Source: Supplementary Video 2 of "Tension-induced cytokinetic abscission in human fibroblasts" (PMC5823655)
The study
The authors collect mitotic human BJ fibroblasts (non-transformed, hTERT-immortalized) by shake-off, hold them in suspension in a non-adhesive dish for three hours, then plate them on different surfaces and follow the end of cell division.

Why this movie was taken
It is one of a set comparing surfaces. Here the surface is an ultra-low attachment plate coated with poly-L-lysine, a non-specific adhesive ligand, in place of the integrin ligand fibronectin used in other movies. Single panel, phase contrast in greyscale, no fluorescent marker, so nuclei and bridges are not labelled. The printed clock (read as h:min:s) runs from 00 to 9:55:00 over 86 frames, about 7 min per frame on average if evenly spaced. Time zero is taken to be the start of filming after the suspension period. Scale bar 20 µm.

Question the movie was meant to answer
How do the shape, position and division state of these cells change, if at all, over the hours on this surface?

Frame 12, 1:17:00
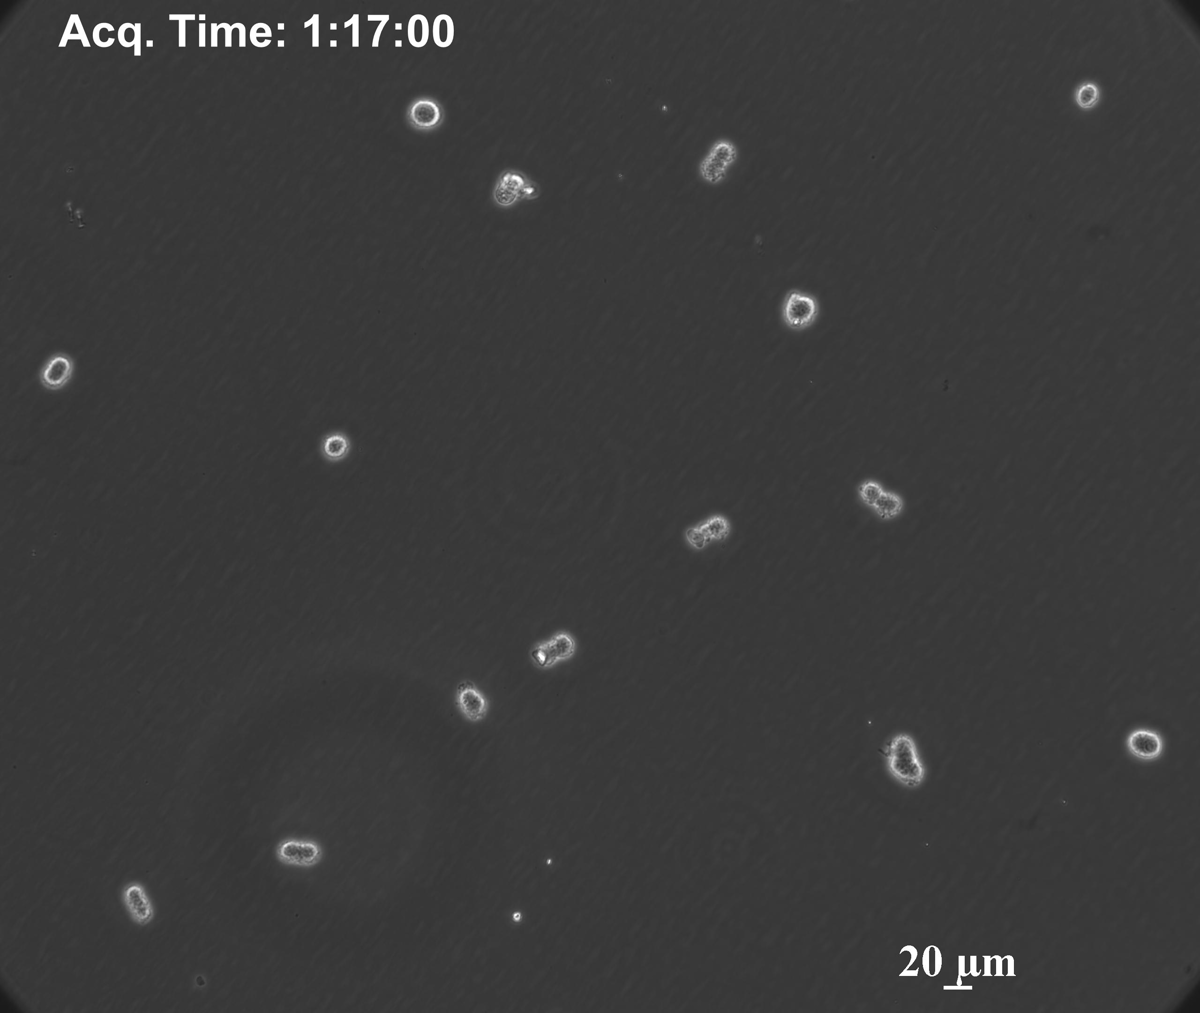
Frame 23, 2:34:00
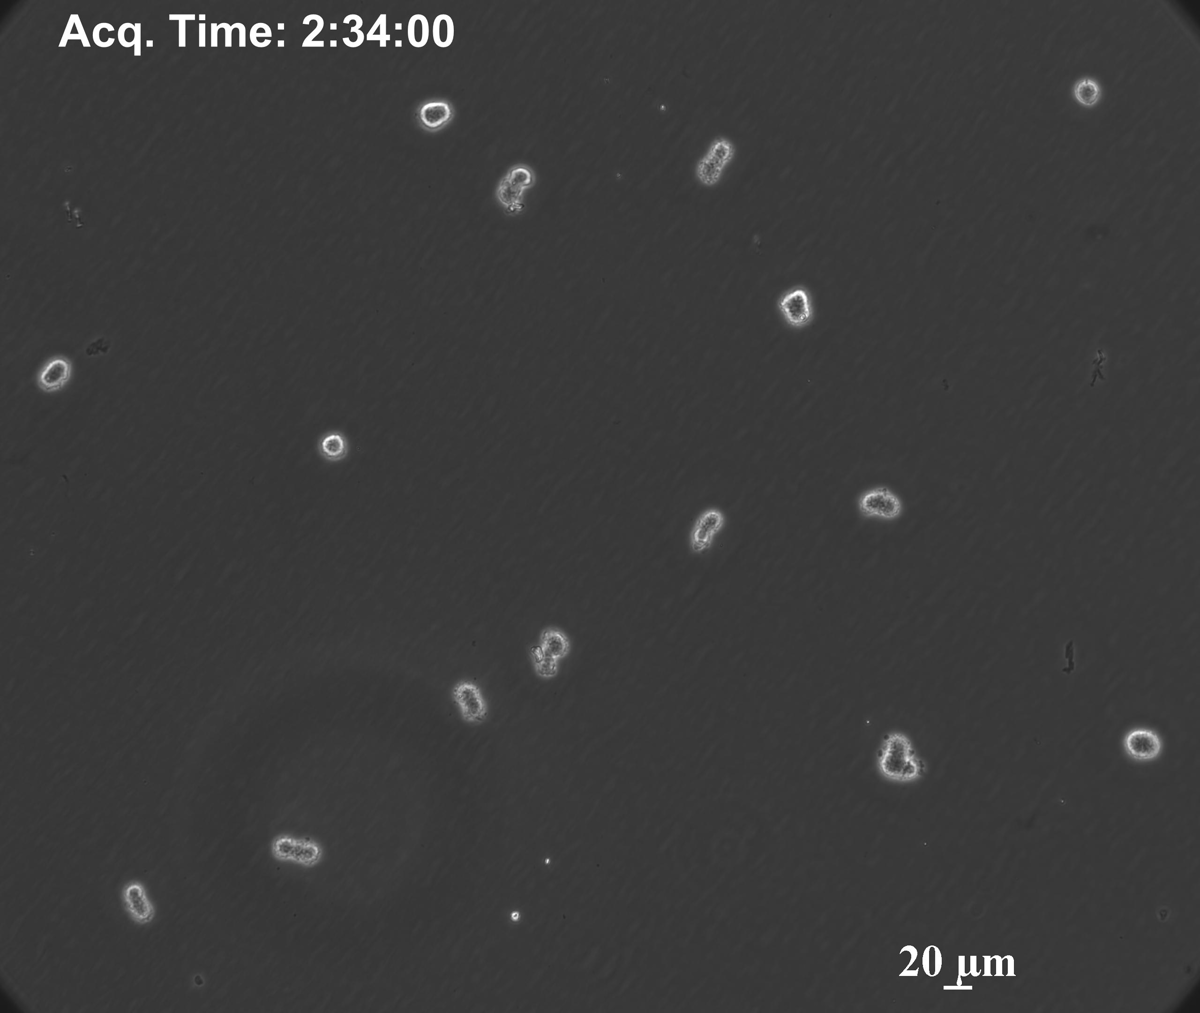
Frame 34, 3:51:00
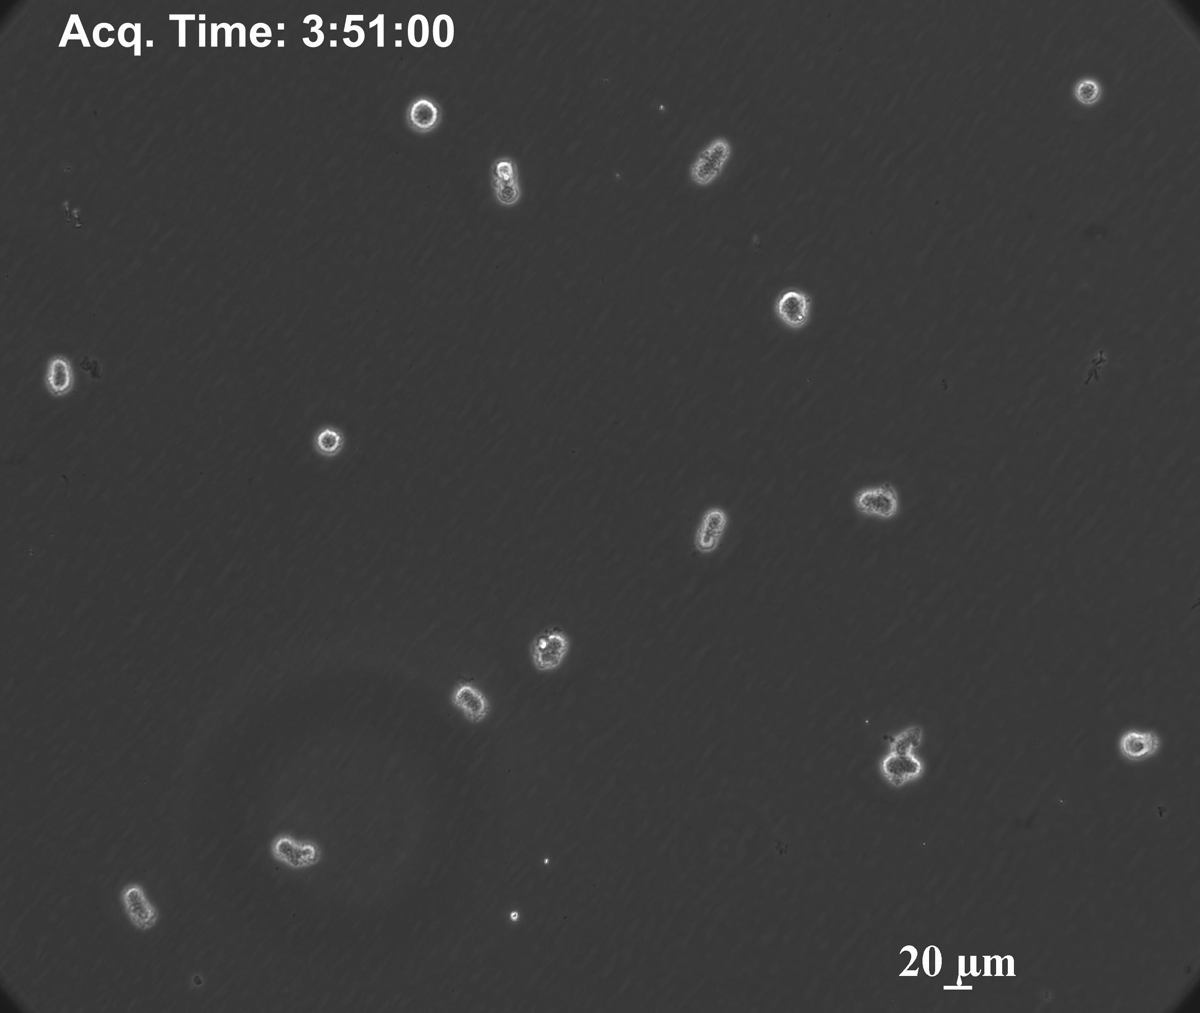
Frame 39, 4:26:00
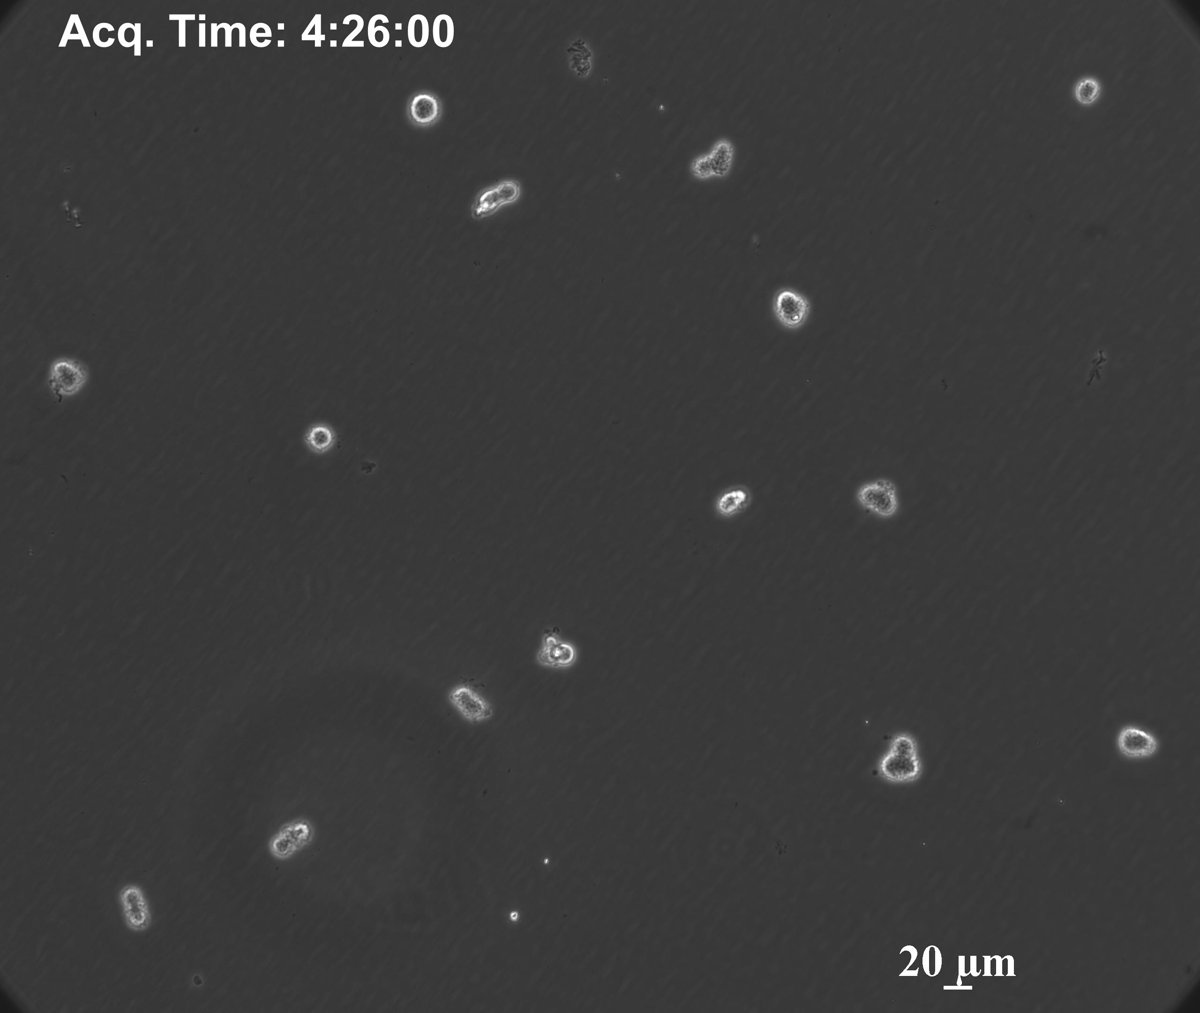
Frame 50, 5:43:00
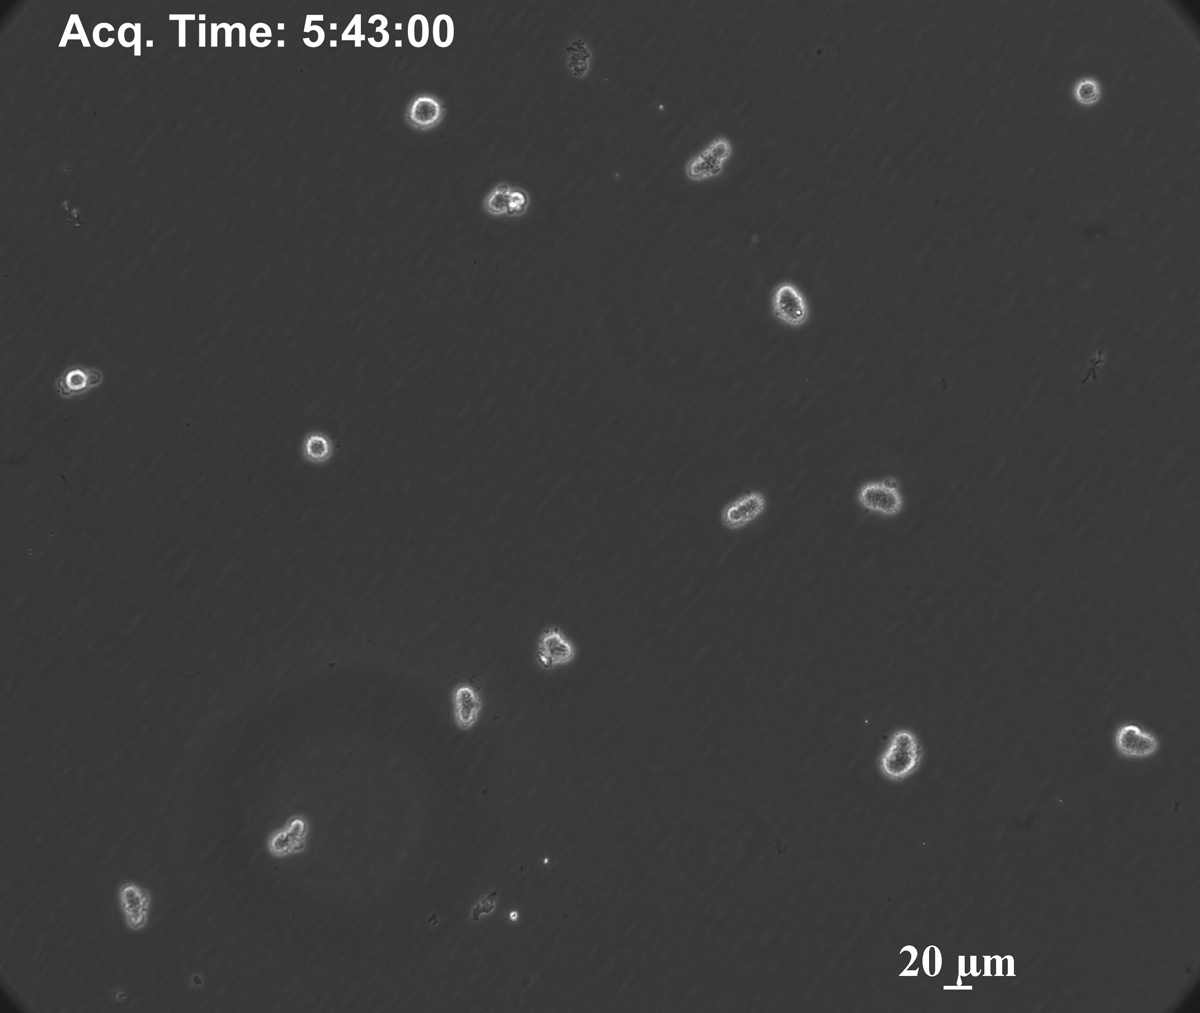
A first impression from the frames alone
One cell lengthens slowly over nine hours with a fixed polar landmark, then shows a line across its middle. Seen: this cell is nearly round at 0:28-1:24, pear-shaped or pointed around 2:34-3:37, a clear oval by 5:36-7:35, and a longer oval from 8:45. A thin transverse line appears from about 9:06. A small bright granule near one end is visible from about 4 h and stays at that end while the axis tilts, so tipping or rolling explains little of the lengthening. Unlike its neighbours, this cell changes mostly in one direction. Established: anaphase elongation and furrowing normally take minutes. Inference: the line may be the end of a very slow division, a partition forming without a deep waist, or the boundary of an old pair relaxing apart. The notes treated only the line and not the hours of lengthening before it.

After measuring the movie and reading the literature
Slow-lengthening cell is probably an old daughter pair
One fibroblast whose outline lengthened over nine hours and then showed a line across its middle is probably two unseparated daughter cells that were already joined before filming, although whether they turned over or changed shape cannot be settled from this movie.

What cannot be tested comes first. The movie has one focal plane and no label, so height, nuclei and continuity across the line are unknown. What follows about cause is inference for one cell of 13.

These fibroblasts were shaken off in mitosis and kept in suspension for three hours, long enough to furrow and stall before separating. On this surface the paper reports no completed division.

The lengthening is real. The long axis grows 28% with no change of width, and no other tracked object of 13 rises so steadily. The line is real too, from 9:06 onward, and it stands out further from its control than in any of the other 12.

Two details of the first reading are wrong. The cell begins as an oval and becomes round in 28 minutes. The granule is visible from the first frame, near the centre, and reaches the rim in the same interval. It afterwards keeps to one end, as reported. Lengthening also reverses twice and recovers. So something turned or rearranged early, and the claim that tipping explains little is not safe.

The best reading is a closely pressed daughter pair present throughout. The group's earlier paper says that unseparated daughters in suspension commonly press into one elongated structure, and the source Figure 2A shows a suspended oval with a thin median line. All three other movies show a line between apposed daughters.

How the outline lengthened is less certain. Two of 12 neighbours change between a disc and a plain pair, which suggests that pairs can stand up and lie down. But both change within about 15-40 minutes, and none tilts over hours. Pure tilting would need the target to stand at about 64 degrees while round, with the granule off-axis. The rise in halo brightness at short lengths looked supportive, but it occurs in 13 of 13 objects and was dropped. The granule's outward motion fits tilting and stretching alike. I give slow tilt and roll about 45%, relaxation of an old pair about 30%.

A late partition in a stalled or binucleate cell is not excluded: the line does come last, no waist is seen, and no earlier line is resolved. It is unlikely given the timing known for this cell line.

What remains new is only the slow time course of one cell. It is of low interest without repeats, labels and depth.

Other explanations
Pair relaxing apart or flattening, little tilt (about 30%, counted inside the 75%). For: steady trend, granule at one end, no slow tilting among neighbours. Against: width does not grow, waist does not deepen (1.04 to 1.02), and length falls and recovers twice.

Late partition or very slow division without a deep furrow (about 10%). For: the line appears only after the lengthening, and no other object of 13 has one as clear. Against: 3 h in suspension came first; suspended BJ cells narrow the furrow to about 5 um by 60 min; midbody proteins are largely gone by 3 h. Not excluded by the pixels.

Binucleate cell after furrow regression, with a fold or nuclear edge as the line (about 10%). For: no waist; the paper allows regression at early stages. Against: line is thin, straight and median for eight frames.

Segmentation, focus or clock artefact (about 5%). For: single focal plane, halo and length are coupled in all objects. Against: no drift, seen by eye, trend in 1 of 13 only.

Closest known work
Nearest: PMC3741384 (opened, passages). It says that in cell lines other than GD25 the two unseparated daughters in suspension rapidly make close contact and appear as an elongated structure in which it is hard to tell whether the midbody is kept. Same kind of object. What is left as new: only the hours-long lengthening and late line in one cell.

PMC5823655 (source, opened): see above; Fig 2A has the same end form.

PMC6702736 (opened, passages): BJ cells stay bi-lobular in suspension for 25 h; in BJ-LT-Ras cells an apparently continuous membrane between daughters is read as possible abscission. Differs in cell line and timing.

PMC5058720 (opened, passages): suspended BJ cells ingress to about 5 um by 60 min, then stall.

PMC12191188 (opened, passages): mesenchymal stem cells complete division in suspension, unlike fibroblasts. PMC5735089 (abstract only): detached Dictyostelium furrow but fail abscission.

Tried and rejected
Halo brightness as a sign of height: it first seemed to support tilting, but the same relation appears in 13 of 13 objects, so it was withdrawn. Two granule trackers lost the granule in early frames and were replaced by a seeded forward tracker checked by eye. A first line score caught the cell rim; a second had no orientation control; the third has 45-degree controls and was run on all objects. In those objects it gave no clear late line, though it is not tuned for bent or two-lobed pairs. Detrended granule-length correlation does not separate tilting from stretching. Two searches gave nothing relevant.

